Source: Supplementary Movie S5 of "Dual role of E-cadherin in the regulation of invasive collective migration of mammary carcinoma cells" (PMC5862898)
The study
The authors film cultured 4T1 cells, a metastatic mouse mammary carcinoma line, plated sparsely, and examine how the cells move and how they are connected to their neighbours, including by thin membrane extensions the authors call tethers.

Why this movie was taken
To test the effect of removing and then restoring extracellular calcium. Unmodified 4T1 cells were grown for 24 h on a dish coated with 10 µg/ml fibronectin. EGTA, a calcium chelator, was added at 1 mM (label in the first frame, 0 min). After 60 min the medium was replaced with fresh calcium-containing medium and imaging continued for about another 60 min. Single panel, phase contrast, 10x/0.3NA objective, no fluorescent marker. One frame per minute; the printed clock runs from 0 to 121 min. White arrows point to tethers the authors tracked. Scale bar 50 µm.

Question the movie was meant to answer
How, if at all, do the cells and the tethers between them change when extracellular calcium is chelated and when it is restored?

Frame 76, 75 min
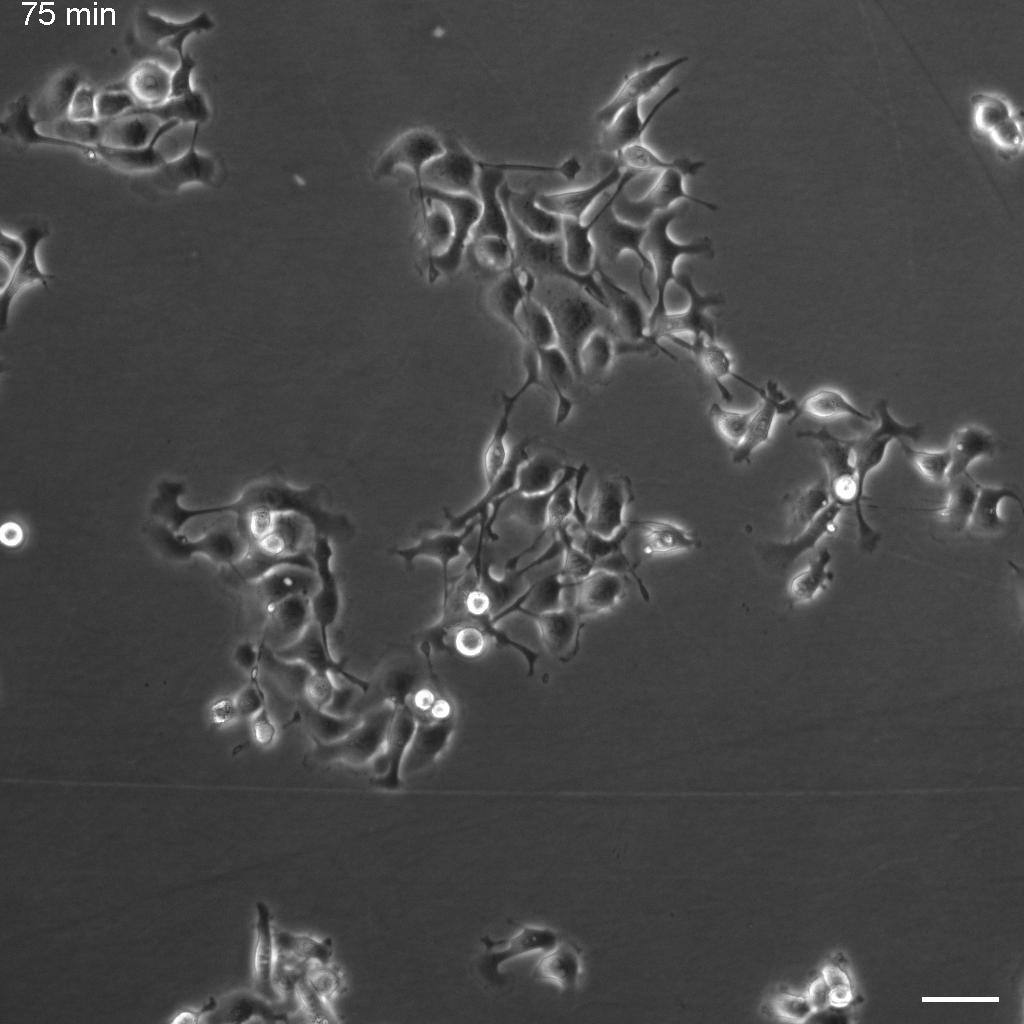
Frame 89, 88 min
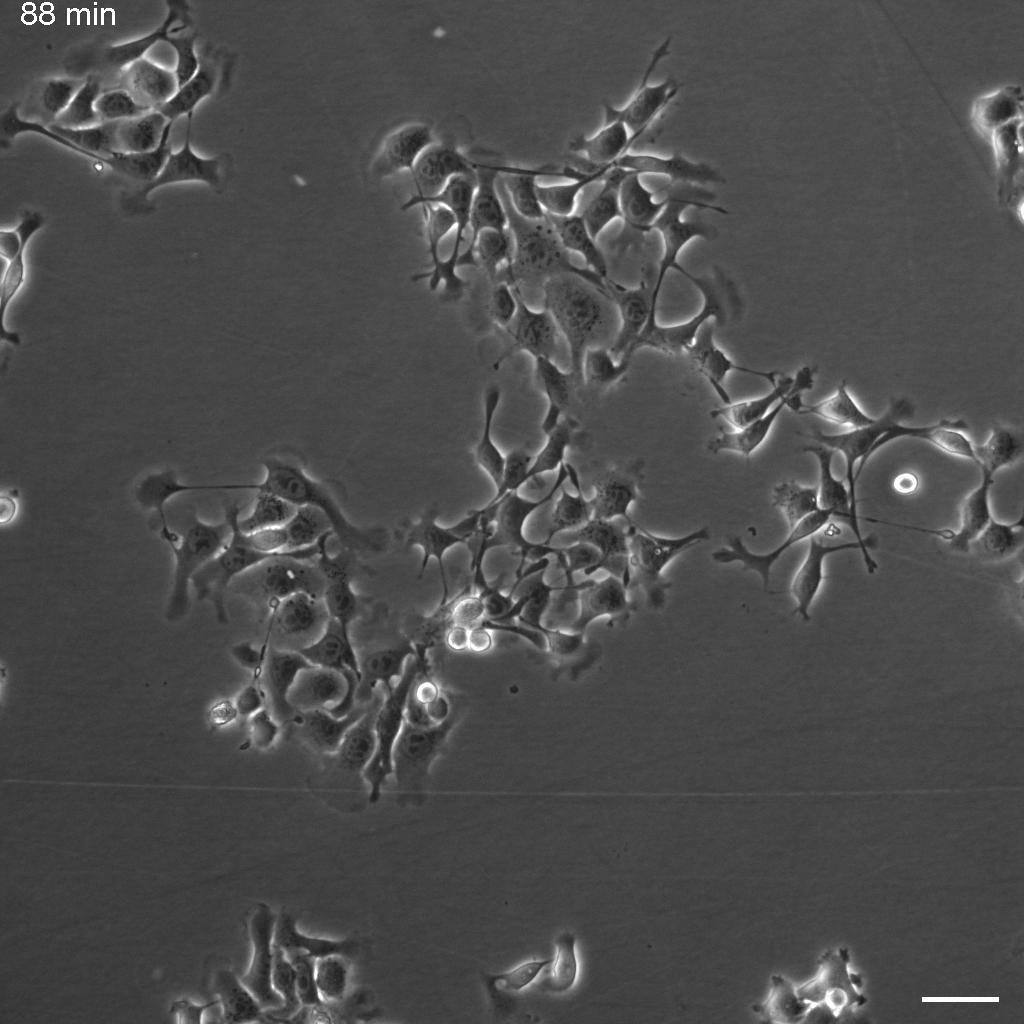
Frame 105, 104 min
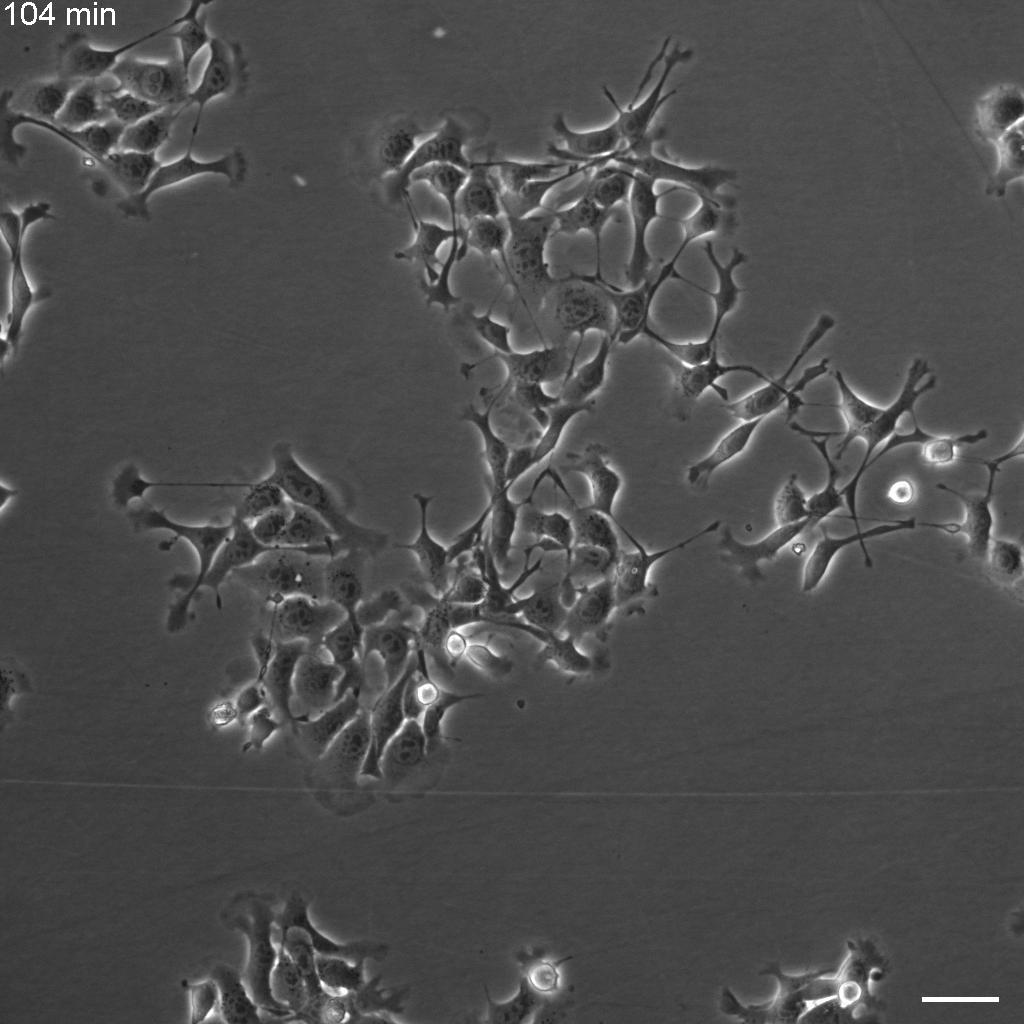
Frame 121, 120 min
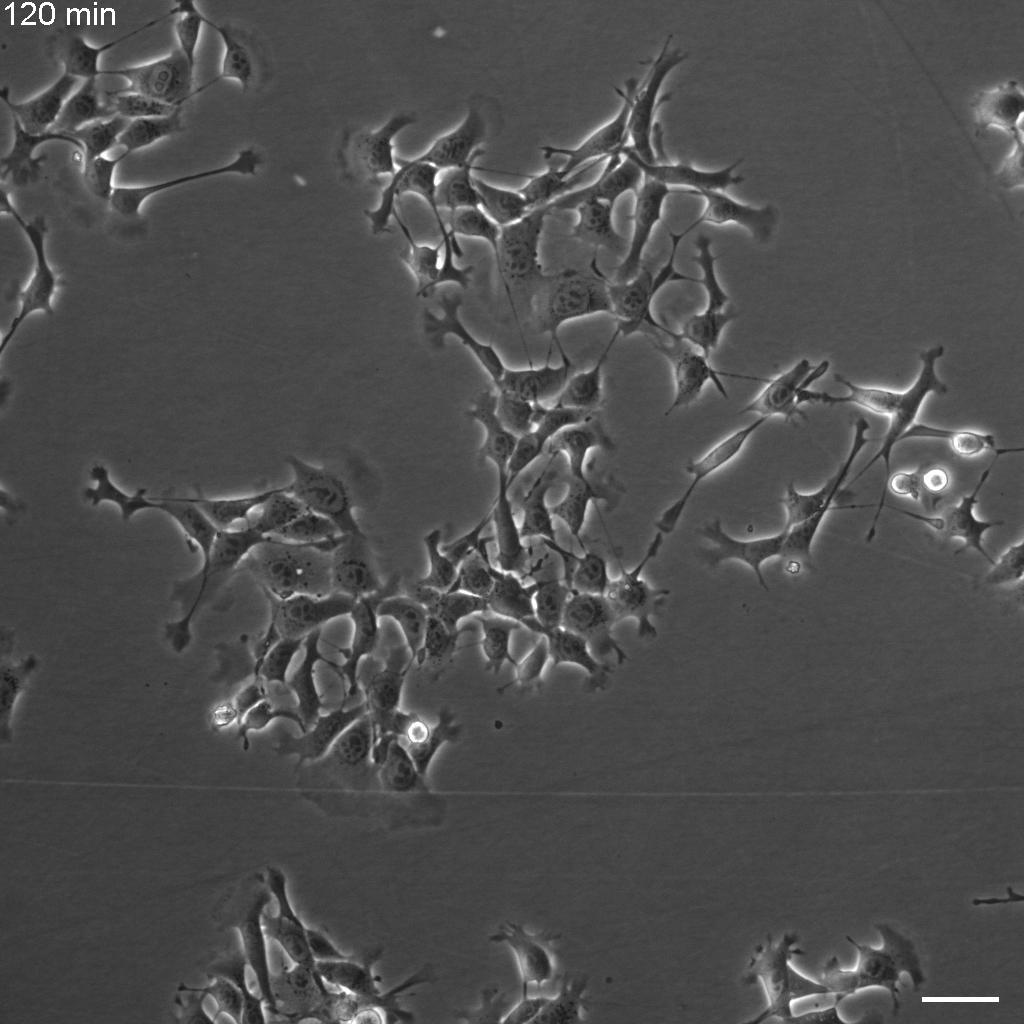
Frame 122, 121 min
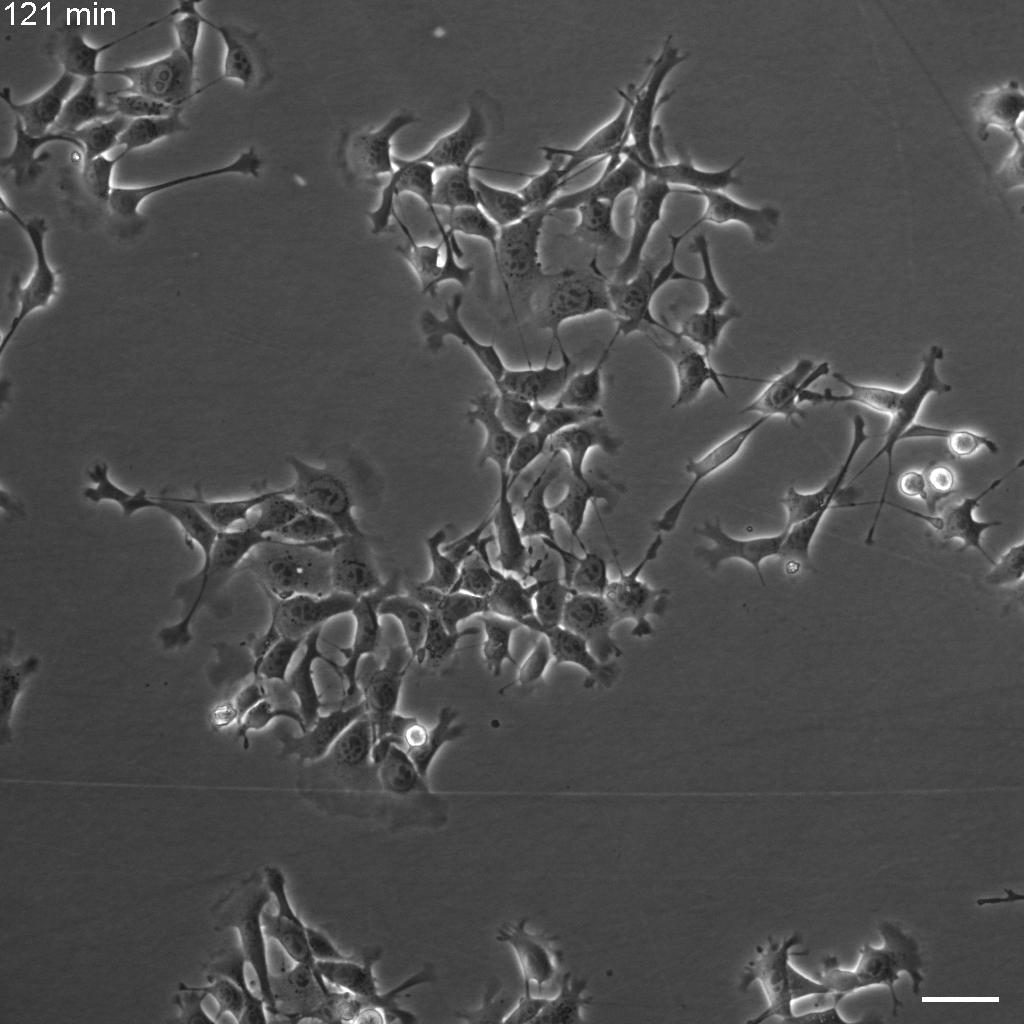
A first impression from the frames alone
A fan-shaped cell end without an evident nucleus moves outward and spins a long strand behind it. Seen: from about 72 min a long cell thins in its middle. The outer end keeps a broad fan and moves away, while the strand reaches about 70 µm by 104 min and persists. A nucleus is visible in the body at the other end but not in the fan. Established: cell fragments without nuclei can crawl in other cell types. Inference: a tether can arise within one cell, when two ends polarise in opposite directions and neither lets go, so it need not mark a former cell-cell junction. Two tightly joined cells remain possible.

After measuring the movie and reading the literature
One cell stretches a tether-like strand within itself
In one filmed cancer cell, after calcium was given back, an end with no visible nucleus crept about 31 µm while the cell body moved away from it, stretching the middle of the cell into a thin strand about 70 µm long that looks like the tethers normally seen between two cells.

The tests that would settle this (nuclear stain, mosaic labels, cadherin imaging, severing) cannot be run on these unlabelled frames. The claim rests on one cell.

For that cell the observation holds. At the upper left of the left-hand island, a cell spread at both ends thins in its middle after calcium is restored. From 72 to 104 min the broad outer end travels 31 µm and the nucleus 20 µm. Along the strand they separate, 24 µm one way and 18 µm the other, though both also shift up the image. The free strand is about 70 µm long at 103 min and persists to the end. A nucleus is plain in the body and never visible in the fan, whose area is 194-257 µm² from 89 to 115 min. The stage jump is confined to frame 62.

Going back in time answers much of the reader's doubt about two cells. EGTA collapsed this cell into one compact body at frames 7-8; it re-spread with two ends and can be followed into the fan-and-strand shape. The fan was therefore already present in EGTA; only the thinning begins around 65-73 min.

The best reading is one cell stretched between two of its own ends. That is inferred from shape and continuity. Against a purely internal origin, the fan lies against the lower neighbour around 72-88 min, keeps a thread to it, and is indistinguishable from its arm by 118-122 min. A junction may have anchored or pulled it. Self-propulsion of the fan and calcium as the cause are untested.

Repeats are thin. Two other cells in this movie show part of the event: one thinned a strand with a free fringed end during EGTA, and its tip met another cell at about 79-83 min; one kept a thick shaft. None of three other movies examined shows the full event; E-cadherin-depleted cells in S8 do draw long thin tails from single cells.

The source paper already says each tether comes from one cell, but ending on a neighbour through E-cadherin. Its Fig S3, made from this movie, does not mark the focal strand. Competing protrusions that stretch one cell and break it into motile pieces are known in dendritic cells. What is left as new is one carcinoma-cell example without the break: an ordinary mechanism in a new setting, and a caution that a tether-like strand need not, by its look alone, join two cells.

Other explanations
(1) Ordinary cell-cell tether, with the fan belonging to the lower neighbour: about 12% as the strand's origin. For: contact and thread at 72-88 min and later, re-merging at 118-122 min. Against: the fan end is continuous with the upper cell through EGTA. A weaker form, one cell whose fan is anchored or pulled by a junction with that neighbour, about 40% and compatible with the best explanation. 
(2) Two tightly joined cells, the outer with a hidden nucleus: about 4%. Against: single compact cell at frame 8; nuclei are visible in flat neighbours in the same frames. 
(3) Passive retraction fibre: about 3%. Against: the far end stays broad and its position moves. 
(4) Cytokinetic bridge: <1%. No division of this cell seen. 
(5) Drift, focus or splice artefact: <1%.

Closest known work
Nearest opened: PMC7265309 (keyword passages). Dendritic cells lacking microtubules or Lfc fail to retract competing protrusions, draw out and rupture, with 'auto-fragmentation into migratory cytoplasts' in more than 25% of Lfc-/- cells. Same: competing ends of one cell, failed retraction, a motile part apart from the body. Different: leukocytes, drug or knockout, confinement, rupture. Left as new: one unmodified carcinoma cell on fibronectin after a calcium switch, strand unbroken for about 45 min. 
PMC5862898, the source (opened): tethers extend from one cell but end on another; left as new is a far end that is the same cell's own spread end. 
Not opened, abstracts only: PMC2645504 (cytofission model), PMC12341899 (enucleated unicellular organisms move), PMC3522597 (long tails in CD82-expressing cells).

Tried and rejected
Automatic strand width and length: thin strand falsely reported at frame 64; not used for onset. Global-threshold fan area before frame 89: failed. Halo gap after about frame 82: too scattered to use. 'Opposite directions': narrowed to separation along the strand, since both ends also moved up the image. Fan shed as a free fragment: not seen by frame 122. S2 T-shaped node as a repeat: rejected, arms lead to cells. Upper-left island cell, frames 100-122: fringed outer end but thick shaft, weak repeat only.

